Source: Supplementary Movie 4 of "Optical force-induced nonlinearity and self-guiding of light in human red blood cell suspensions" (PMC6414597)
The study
The authors send a continuous-wave laser beam through suspensions of human red blood cells in isotonic, hypotonic or hypertonic buffer, and study how light and cells affect each other. Cells from anonymous donors were washed in phosphate-buffered saline before being suspended.

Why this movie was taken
It is one of a set filmed under a microscope to look at single cells near a laser beam in each buffer. Here the buffer is hypertonic (NaCl 14.0 mg/mL; isotonic is 8.2), in which the paper describes cells as "shrunk", with an irregular spiky shape. The beam is 532 nm, 100 mW, focused through a 100x oil immersion objective (NA 1.3). A droplet of suspension lies between slide and cover slip. The image is a single greyscale camera view with no fluorescent marker. The supplement says a circle marks the beam position, but none is visible in the first and last frames. No clock or scale bar is visible in those frames; frame interval and scale are not given. Identified from caption and file order.

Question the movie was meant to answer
How, if at all, do red blood cells in hypertonic buffer move in the presence of the 532 nm beam?

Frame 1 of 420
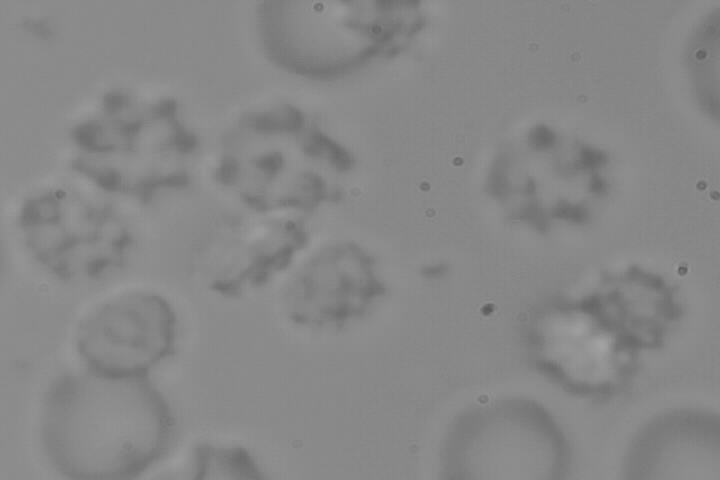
These human red blood cells are essentially membrane bags of concentrated haemoglobin, with no nucleus and no motility of their own, so any directed travel must come from outside forces. A spectrin network under the bilayer normally holds each cell as a smooth biconcave disc. In hypertonic salt, water leaves, largely through aquaporin-1, while most solute stays behind. Volume falls, membrane area does not, and haemoglobin becomes more concentrated, which raises the refractive index relative to the buffer. The beam should therefore pull cells toward its brightest region by gradient force and push them along its axis by scattering; haemoglobin also absorbs at 532 nm, so local heating could add flow.

Most cells here are crenated: the isolated cell and the loose group opposite it bear blunt knobs around their rims and across their faces, as expected for echinocytes. Several neighbours keep smooth, round outlines, so shape is not uniform; they may have responded less to the salt or been flattened against glass, and defocus may hide fine bumps. Washing away albumin and contact with glass can also promote spikes, so salt may not be the only cause. Some cells touch or overlap, perhaps by settling. One frame cannot show motion, and no beam marker or obvious gathering point is visible, so this serves as the starting arrangement.

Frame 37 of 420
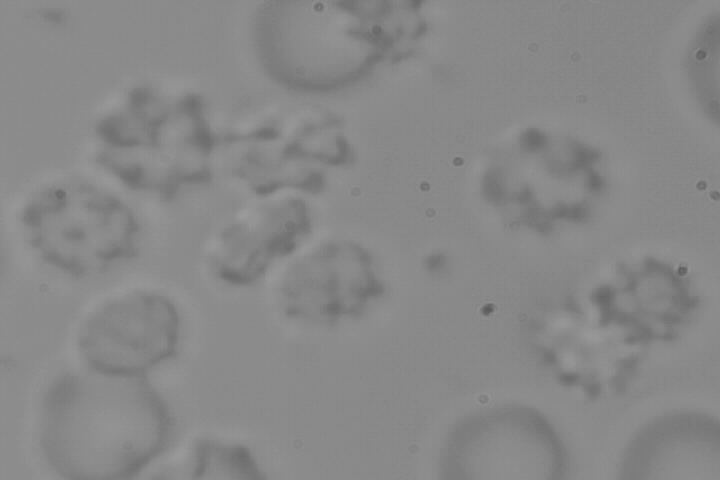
The crenated cell in the middle of the loose group is probably tipping edge-on. Its broad, knobby face holds with a central spike until about frame 19, then narrows and its knobs rearrange. A rigid, spiky body turning would do this without losing volume, although local membrane deformation is possible. Its crenated neighbour moves steadily toward it, by about a fifth of a cell diameter, with its knob pattern largely intact, so this cell is being carried rather than reshaped, and the two now nearly touch. The bilobed cell below and the large smooth cell beyond also shift toward the tipping cell.

Elsewhere, the other smooth cells hardly move and the isolated cell barely edges inward, while both cells of the opposite pair shift outward together. These differing headings argue against uniform drift. Optical pull with torque near the tipping cell could explain this, but with no beam marker, local flow or Brownian tumbling remain possible. The pair's bright partner now shows clear spikes, probably from a change in height or tilt, supporting the earlier caution that defocus hides bumps.

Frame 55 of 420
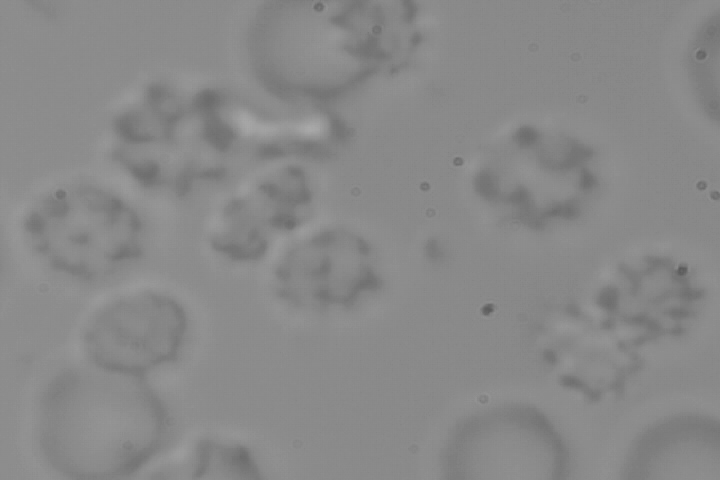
The middle crenated cell completes its turn onto its edge. Its knobby face collapses into a narrow profile by about frame 46, then stays edge-on while a bright band along it strengthens. Haemoglobin seen through the cell's full width gives a longer, denser optical path that probably focuses the lamp light; leaked laser light is not excluded. The band is brighter at both ends than in the middle, consistent with a disc that keeps some thick rim and thin centre. In other optical traps, red cells typically turn edge-on to put more of their volume along the beam, so trapping here is the likely cause.

Neighbours now converge from several sides: the crenated cell on its flank reaches its end, two cells below move up toward it, the large smooth cell approaches, and the isolated cell, nearly still before, begins moving inward. Simple drift cannot produce this. Gradient force acts mainly near the focus, so heat-driven flow may carry the distant cells.

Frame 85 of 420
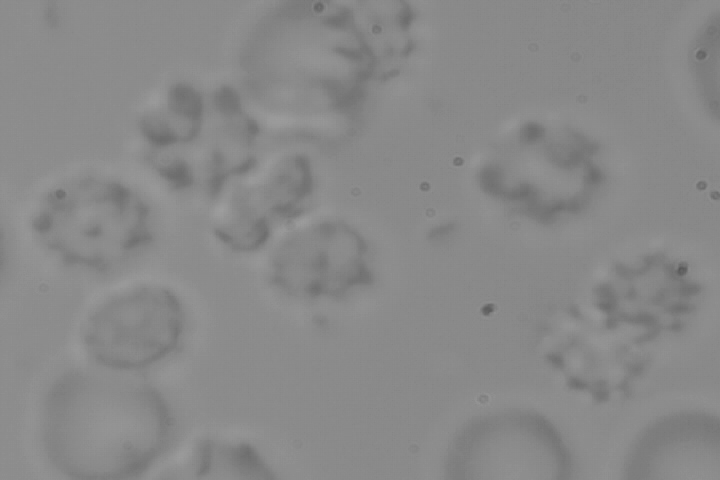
The edge-on cell is probably being displaced in depth as neighbours crowd in. Its bright band weakens steadily from about frame 65 and is faint by frame 85, while its dark border also dissolves. Axial scattering force could push it out of the focal plane. The large smooth cell is a second candidate: it slides inward until its edge meets or overlaps the band, so it may be covering or displacing the cell. Haemoglobin loss is not needed to explain the fading.

The crenated flank cell advances with its blunt knobs preserved, so it is still carried as a fairly stiff body. The bilobed cell below it closes in and shows a clearer double outline, probably a tilted disc. The crenated cells farther out creep inward more slowly, as expected if transport weakens with distance. The large smooth cell also gains dark streaks near its overlap with a spiky cell, either wrinkling or superimposed spikes.

The isolated cell now edges slightly outward, so its earlier inward movement was not sustained and is weak evidence for long-range attraction.

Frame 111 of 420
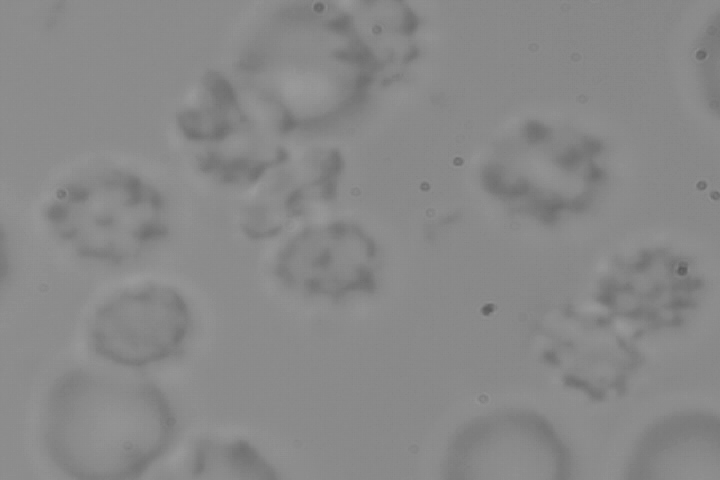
The crenated flank cell is probably starting the same turn its predecessor made, as it is drawn further into the gathering point. It keeps moving inward while its upper knob on the inner side fades by about frame 102, its paired outer knobs close into one compact lobe, and its lower knobs join into a continuous dark rim. Separate knobs lining up in projection would do this, so tilting fits better than loss of spicules, although squeezing against neighbours could also deform it.

The bilobed cell follows, losing its clear outline and showing small knobs, probably as it changes tilt or height. In the large smooth cell, the lower border sharpens and a bright centre appears between frames 102 and 111; it may be tilting or changing depth, with the earlier edge-on cell no longer separable.

The outer crenated cell creeps inward, whereas the isolated cell barely moves. A small rod in the open buffer rotates without travelling inward, which weighs against strong flow there unless it is tethered.

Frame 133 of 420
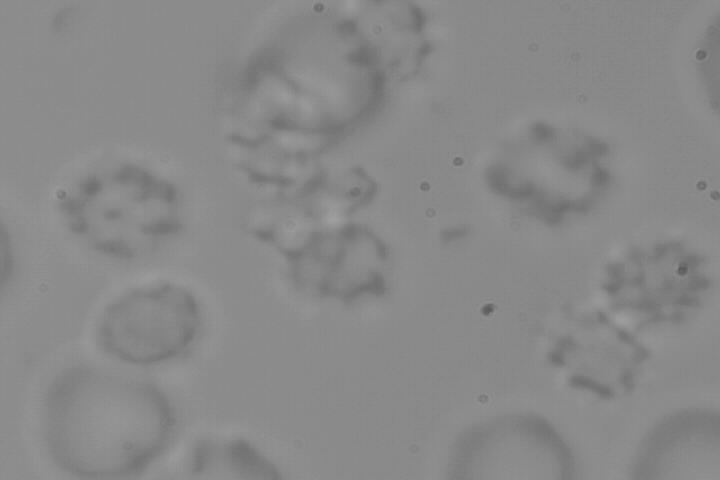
The crenated flank cell is probably being turned and drawn across the edge of the large smooth cell. Its outer lobe fades and its lower rim curls into a ring with a dark knob by about frames 122 to 129; then, within a few frames, these give way to stacked dark and bright streaks running under or over the smooth cell's border. Slow approach followed by sudden reordering suits a cell entering a steep part of the optical gradient, though release from contact or a change in depth could look similar. Overlap prevents telling whether the membrane itself folds.

The bilobed cell and the crenated cell below it now overlap, but both slide sideways rather than inward. The isolated cell, the opposite pair and the small rod shift the same way, while large smooth cells near the bottom barely move, perhaps stuck to glass. Slow buffer drift therefore probably adds to the motion, and may explain the isolated cell's earlier outward creep. The outer crenated cell travels farther than the isolated one, so some attraction remains plausible.

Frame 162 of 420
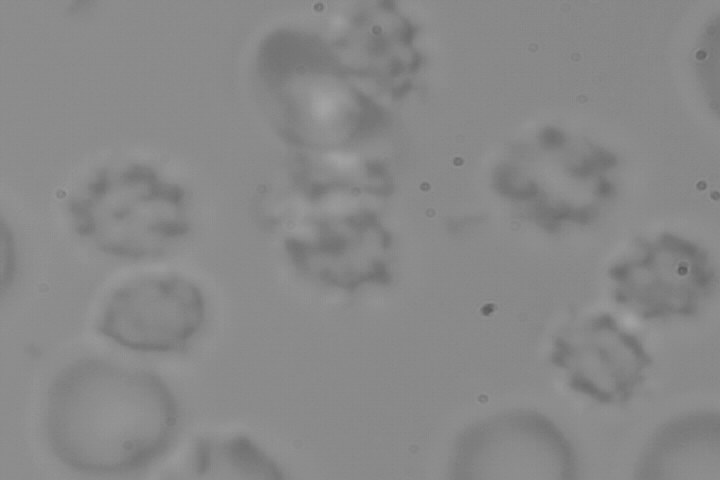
The large smooth cell is probably now taking its turn at being reoriented in the beam. A dark crescent builds along its outer border by about frame 143. Its bright patch then moves from the lower edge toward the centre, and by frame 162 the round outline has narrowed to a slanted oval with two dark ends. A tilting disc, thicker along the viewing path, would do this and act as a stronger lens; deformation, height change or a cell hidden beneath could contribute.

The streaks left by the flank cell disappear from that border by about frame 143. It and the bilobed cell become a compact, knobby band, so overlap now hides which cell is which. The crenated cell below moves up against them by about a tenth of its diameter with its spikes preserved, but smooth cells well away from the group shift the same way by nearly as much, so drift could account for this tightening.

The outer crenated cell and the isolated cell shift by a similar short distance on different headings, and neither follows the shared drift. Some local pull or flow may therefore still reach them, but movements this small are weak evidence.

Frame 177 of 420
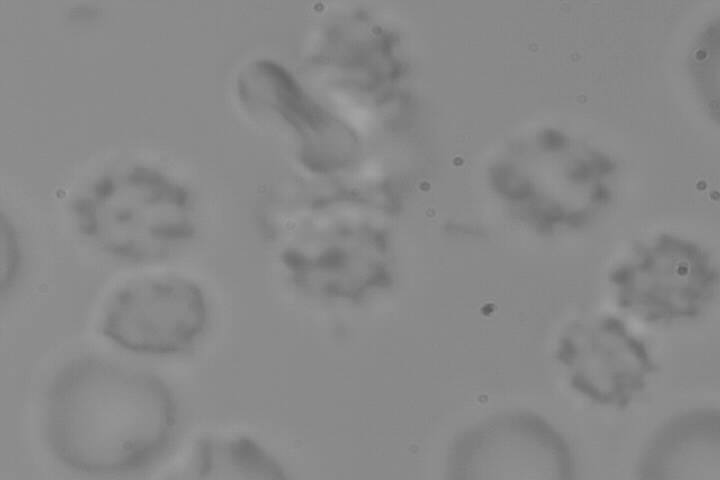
The large smooth cell has now turned almost fully on edge, revealing a biconcave disc: two rounded ends of thick rim joined by a narrow waist. Its bright centre fades by about frame 169, then the slanted dumbbell emerges and sharpens by frame 177, so the tilting proposed earlier now fits well. The slight inequality of the two ends suggests incomplete rotation or some bending; optical folding could give a similar narrow shape. No spicules appear along this profile, so defocus was probably not hiding coarse ones, and this cell really has kept a smoother shape than its neighbours in the same salt.

The spiky cell alongside shifts toward the space the smooth cell vacates while its lower knobs blur, probably as it tilts or changes depth. The crenated cell below shows darker knobs on its inner face and slips slightly away, so packing is not steadily tightening. More distant cells barely move, which places the strong reorientation near the probable trap.

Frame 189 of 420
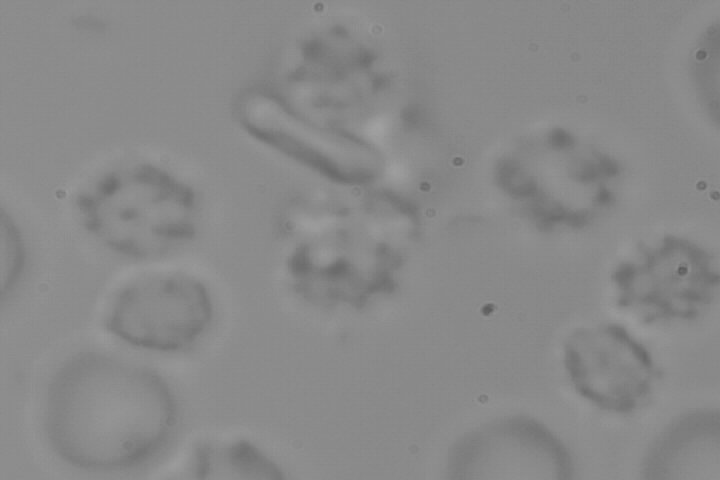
The large smooth cell completes its edge-on turn and is now being carried as a whole toward the packed cells beside it. By about frames 181 to 183 both flanks sharpen into continuous borders and its two ends become more alike, so their earlier inequality probably reflected incomplete rotation. The flank facing the spiky cell dips more than the opposite one, suggesting a slightly bent or cupped disc rather than a symmetric biconcave one. The cell then swings its long axis and straightens, keeping about the same length. By frame 189 its waist has nearly vanished and its inner flank has softened; a tilt or depth change is likely, though some bending or stretching is possible.

The spiky cell beside it slides along that inner flank with its knobs preserved, consistent with crowding or a shared pull. More distant cells shift slightly in a common direction, probably drift. One cell of the opposite pair loses most visible spikes, probably by tilting or changing height, so a smooth outline alone remains weak evidence of a smooth membrane.

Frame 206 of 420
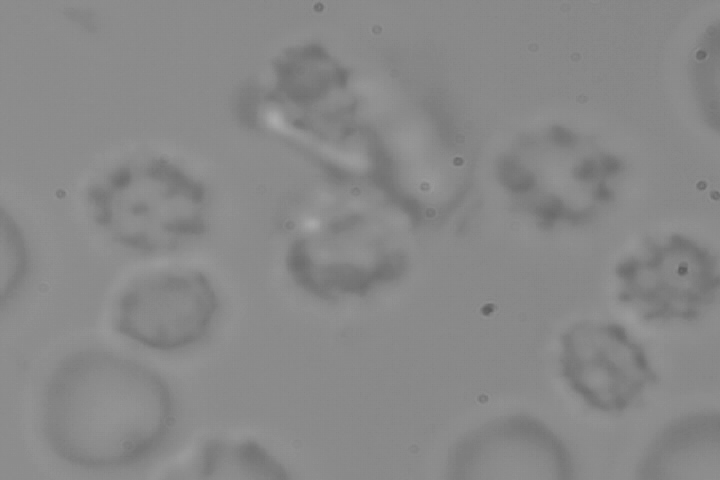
The large smooth cell stays edge-on but is probably moving in depth, as its predecessor seemed to. Its two sharp flanks dissolve by about frame 195, leaving a narrow bright band, brightest at its outer end, that keeps its length and slant. A haemoglobin-rich disc on edge focusing the lamp light would look like this once shifted from the focal plane, so the softening at frame 189 was probably mostly a depth change; leaked laser light is not excluded. The spiky cell slides along the band and by frame 206 overlaps its outer end.

On the group's far flank, an elongated cell emerges from vague patches, gaining a dark inner border and widening into an oval. It is probably a displaced cell returning toward focus or tilting, perhaps one lost earlier, though its identity cannot be traced.

Below, the crenated cell's knobs merge into a dark crescent, probably as it tilts. Two cells to one side creep inward together while the crenated cell opposite hardly moves, so weak attraction or local flow both remain possible.

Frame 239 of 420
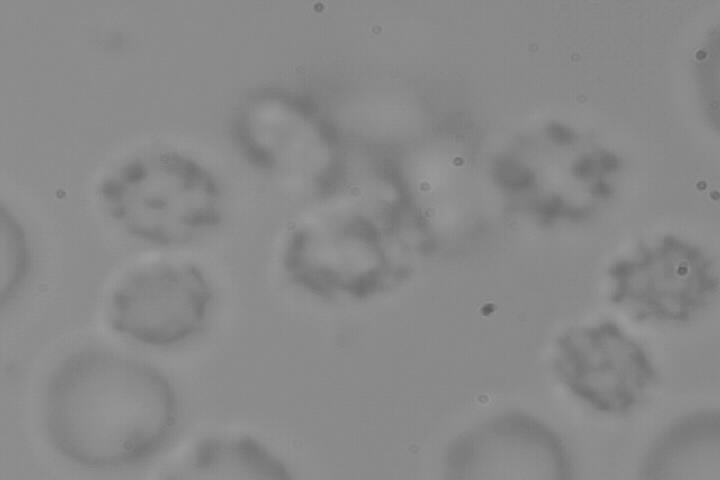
The spiky cell beside the smooth one is now taking its own turn, probably in the trap. The bright band of the edge-on smooth cell is covered and fades by about frame 217, probably through overlap together with further depth change. Meanwhile the spiky cell slides over the outer end of that band, opens into a knobby ring, briefly looks two-lobed near frame 226, then becomes a slanted oval by frame 239. Its knobs can be followed along the rim as they draw together, and some still show on the inner side at about frame 234. Progressive tilting of one stiff echinocyte explains the sequence better than spicule loss or the smooth cell re-emerging.

The crenated cell below closes from a crescent into a ring, while knobby material emerges beside it, perhaps a hidden neighbour returning to focus. The oval on the far flank fades, suggesting the cluster is stacked and reshuffling in depth.

The outer crenated cell keeps moving inward while its lower neighbour edges outward, so they no longer travel together. A second small rod, out in the buffer beyond these cells, drifts inward more than twice as far as the outer crenated cell, from beyond likely gradient-force range, which makes local flow more plausible than I earlier judged. The first rod has meanwhile reached the cluster's far flank and can no longer be separated from it.

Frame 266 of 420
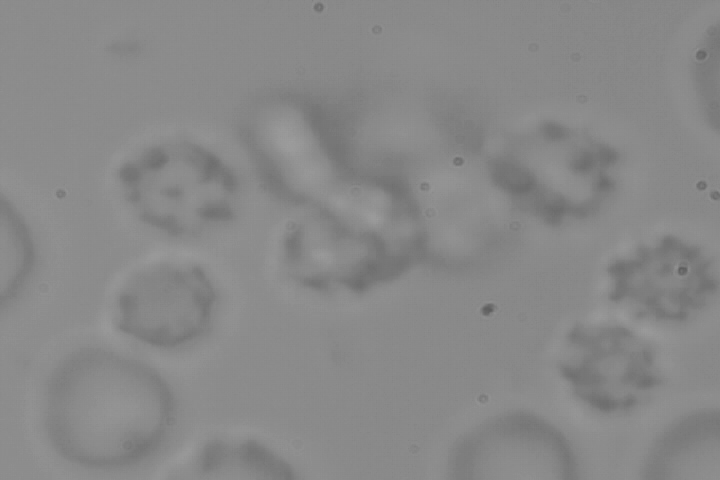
The spiky cell, seen as a slanted oval, now turns almost fully on edge, repeating the reorientation its predecessors showed. It narrows quickly to about frame 253, becoming a long bright band between dark flanks, then mostly holds that pose while its edges soften, probably through a small depth change. Its knobs merge into the dark border by about frame 250, so its flanks now look smooth. The outline can be followed continuously from the knobby ring, so alignment of spicules along the rim, together with defocus, is a better reading than a smooth cell or a loss of spicules. It turns within about a third of a cell diameter of where the first crenated cell and the large smooth cell did, as a fixed beam would produce.

Between this cell and the crenated one below, vague material gathers into a second compact bright body with a dark outer border, distinct by frame 253. It is probably another tilted cell, possibly the smooth one moved deeper into the group, so the cluster seems to hold several cells stacked around the likely trap. The crenated cell keeps its lower knobs while its inner side merges into a dark shared border, suggesting crowding or overlap.

The outer crenated cell moves inward by about a fifth of its diameter with its spike pattern intact. Its lower neighbour and the cells beyond shift about a fifth as far, and the crenated cell opposite barely moves. Slight drift alone cannot carry the outer cell this far, so a local pull or flow is likely.

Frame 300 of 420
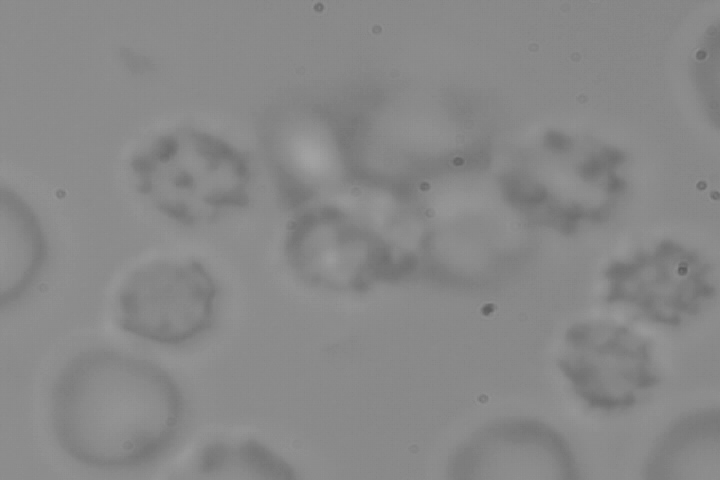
The edge-on spiky cell is probably moving in depth again, as its predecessors seemed to, while being carried farther into the group. Its bright band loses the end nearest the crenated cell by about frame 283, then shrinks to a compact bright spot by frame 300 while its flanks blur. At the same time the bright body shifts inward by about a fifth of a cell diameter, so it is not held at the place where it turned. A rigid round disc seen on edge spans a full diameter however it spins about its own axis, so this shortening suggests defocus, overlap by neighbours, or folding; the haemoglobin would still act as a lens.

The crenated cell below gradually closes into a ring, with its knobs gathered on one side, probably by tilting. The second bright body beside it loses its border, while two broad, faint outlines strengthen on the far flank, consistent with cells stacked at different depths.

The outer crenated cell moves inward while the crenated cell opposite moves outward at roughly a right angle to it, by a similar distance. Most distant cells move much less, and on differing headings. Uniform drift therefore does not explain these movements, although a local flow that varies across the field could.

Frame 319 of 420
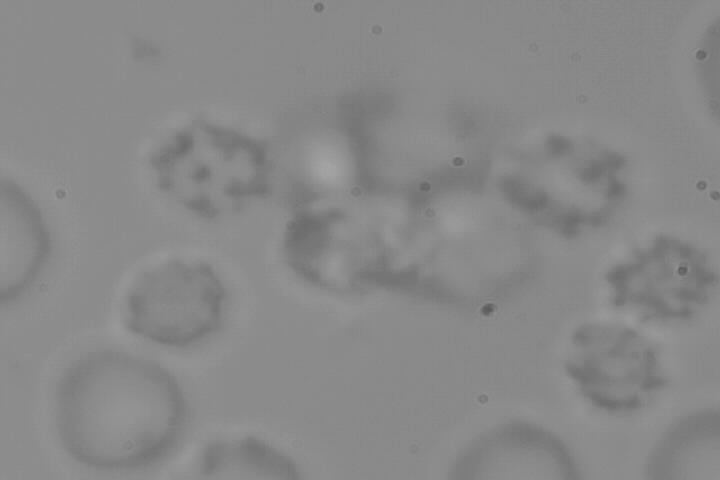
The crenated cell below the trap is probably tilting again, after briefly lying as a ring. Its inner rim opens and a dense, dark patch gathers on its outer shoulder by about frame 309, then stays. Its knobs on the other side merge into a streak continuous with the border of the faint cell beyond. Rotation that stacks knobs and haemoglobin along the viewing path would do this quickly, though overlap or crumpling against neighbours could too. The edge-on cell's bright spot keeps its brightness and moves inward by about a sixth of a cell diameter, so that cell probably stays out of focus while it is carried deeper into the group. The upper faint outline gains dark patches, perhaps from another depth change.

The outer crenated cell moves inward with its spikes intact, about as far as the bright spot, and is now close to it. It travels about twice as far as its lower neighbour, while the crenated cell opposite stays almost still and the lower cell of the pair drifts outward. The rod shifts sideways rather than inward, so it gives no sign of steady inflow in this interval. A short-range pull, or local flow, adding to slight drift fits best.

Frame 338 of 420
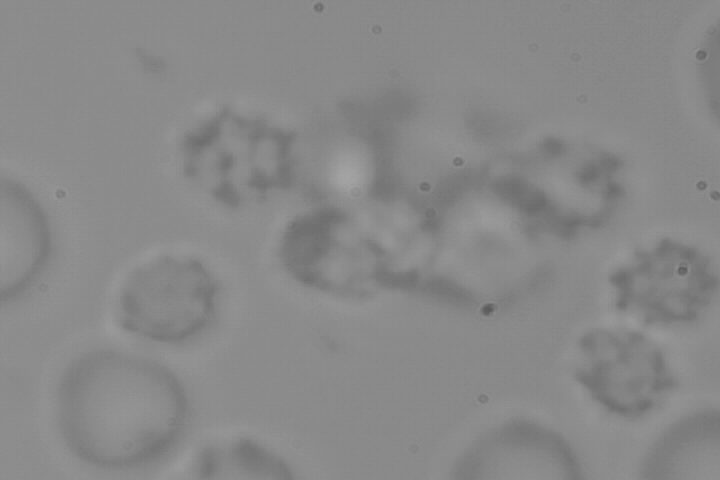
The outer crenated cell is probably being drawn deeper into the group. It moves steadily inward with its central spike preserved, while the knobs on its leading side link into a closed ring, which suggests slight tilting. The bright spot ahead of it and the dark patch beyond move the same way by nearly as much, so the gap narrows only slightly. The edge-on cell that probably makes that spot is therefore not pinned, and the beam may lie deeper within the group than I assumed.

The lower neighbour slips outward, as does the lower cell of the pair, while the rod moves toward the group on a different heading. Uniform drift cannot explain this; a local pull plus heat-driven flow could.

The crenated cell below stays put, but its open inner rim closes into a smoother oval with a broader dark shoulder, probably by further tilting. Beside it, the faint cell gains a bright ring around a dimmer centre, probably a disc nearing focus, and its border now meets or overlaps the opposite crenated cell, which barely moves.

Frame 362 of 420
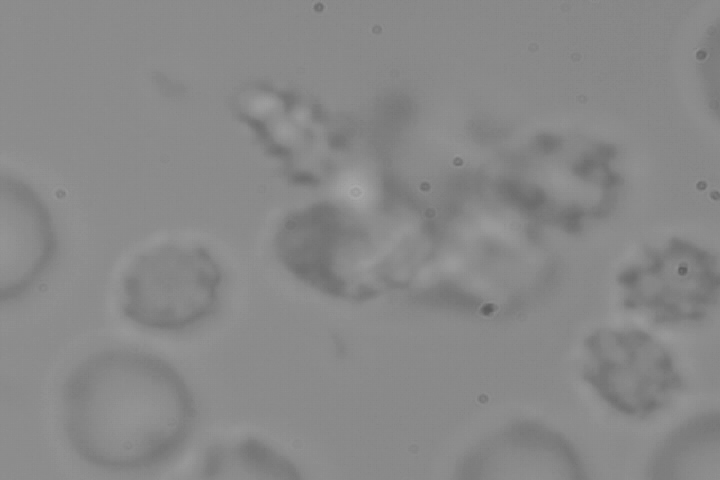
The outer crenated cell is now turning edge-on, probably under optical torque as it reaches the steep part of the trap's gradient. It approaches broad-faced until about frame 346, then narrows quickly from frame 350, and by frame 362 is a slim body about as long as its former diameter, with one end beside the bright spot. Knobs persist along its flanks, so this is mainly rotation of a stiff echinocyte rather than loss of spicules or volume; contact torque or some folding could contribute. Bright patches along its interior fit a deeper haemoglobin path focusing lamp light. It turns almost where the earlier cells did, which supports a beam fixed in position.

The cell travels about half its diameter, several times farther than the opposite pair and distant cells, which share a slight drift, so a local pull is well supported. The rod also approaches, leaving room for flow. The crenated cell below stays put while its dark shoulder broadens, probably through further tilting or overlap.

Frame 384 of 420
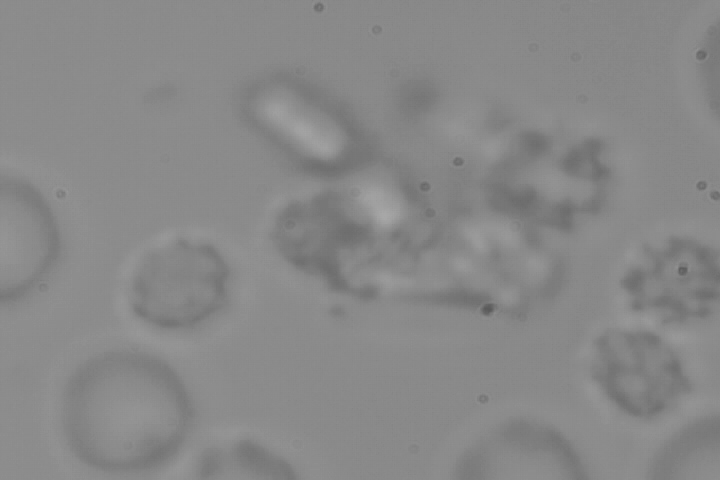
The outer crenated cell finishes turning edge-on and is now probably being pushed in depth rather than drawn farther in. Its interior patches merge into one bright band by about frame 369, and its knobs fade. The band then broadens and softens inside a dark halo while the cell's centre barely advances. Axial scattering force could do this, with the haemoglobin-rich body still acting as a lens. Spicule loss isn't needed, and this known spiky cell now looks smooth, just as the previous spiky cell did once it stood on edge.

The neighbouring bright spot extends inward into a slanted band by about frame 377 and shifts inward by about a third of a cell diameter. It is probably the earlier edge-on cell still being carried inward, while turning or returning toward focus. The crenated cell below regains a knobby texture as its oval rim breaks up, suggesting another tilt or overlap.

The opposite crenated cell moves inward against the slight drift of the pair, while the distant smooth cell hardly moves, which supports a local pull or flow.

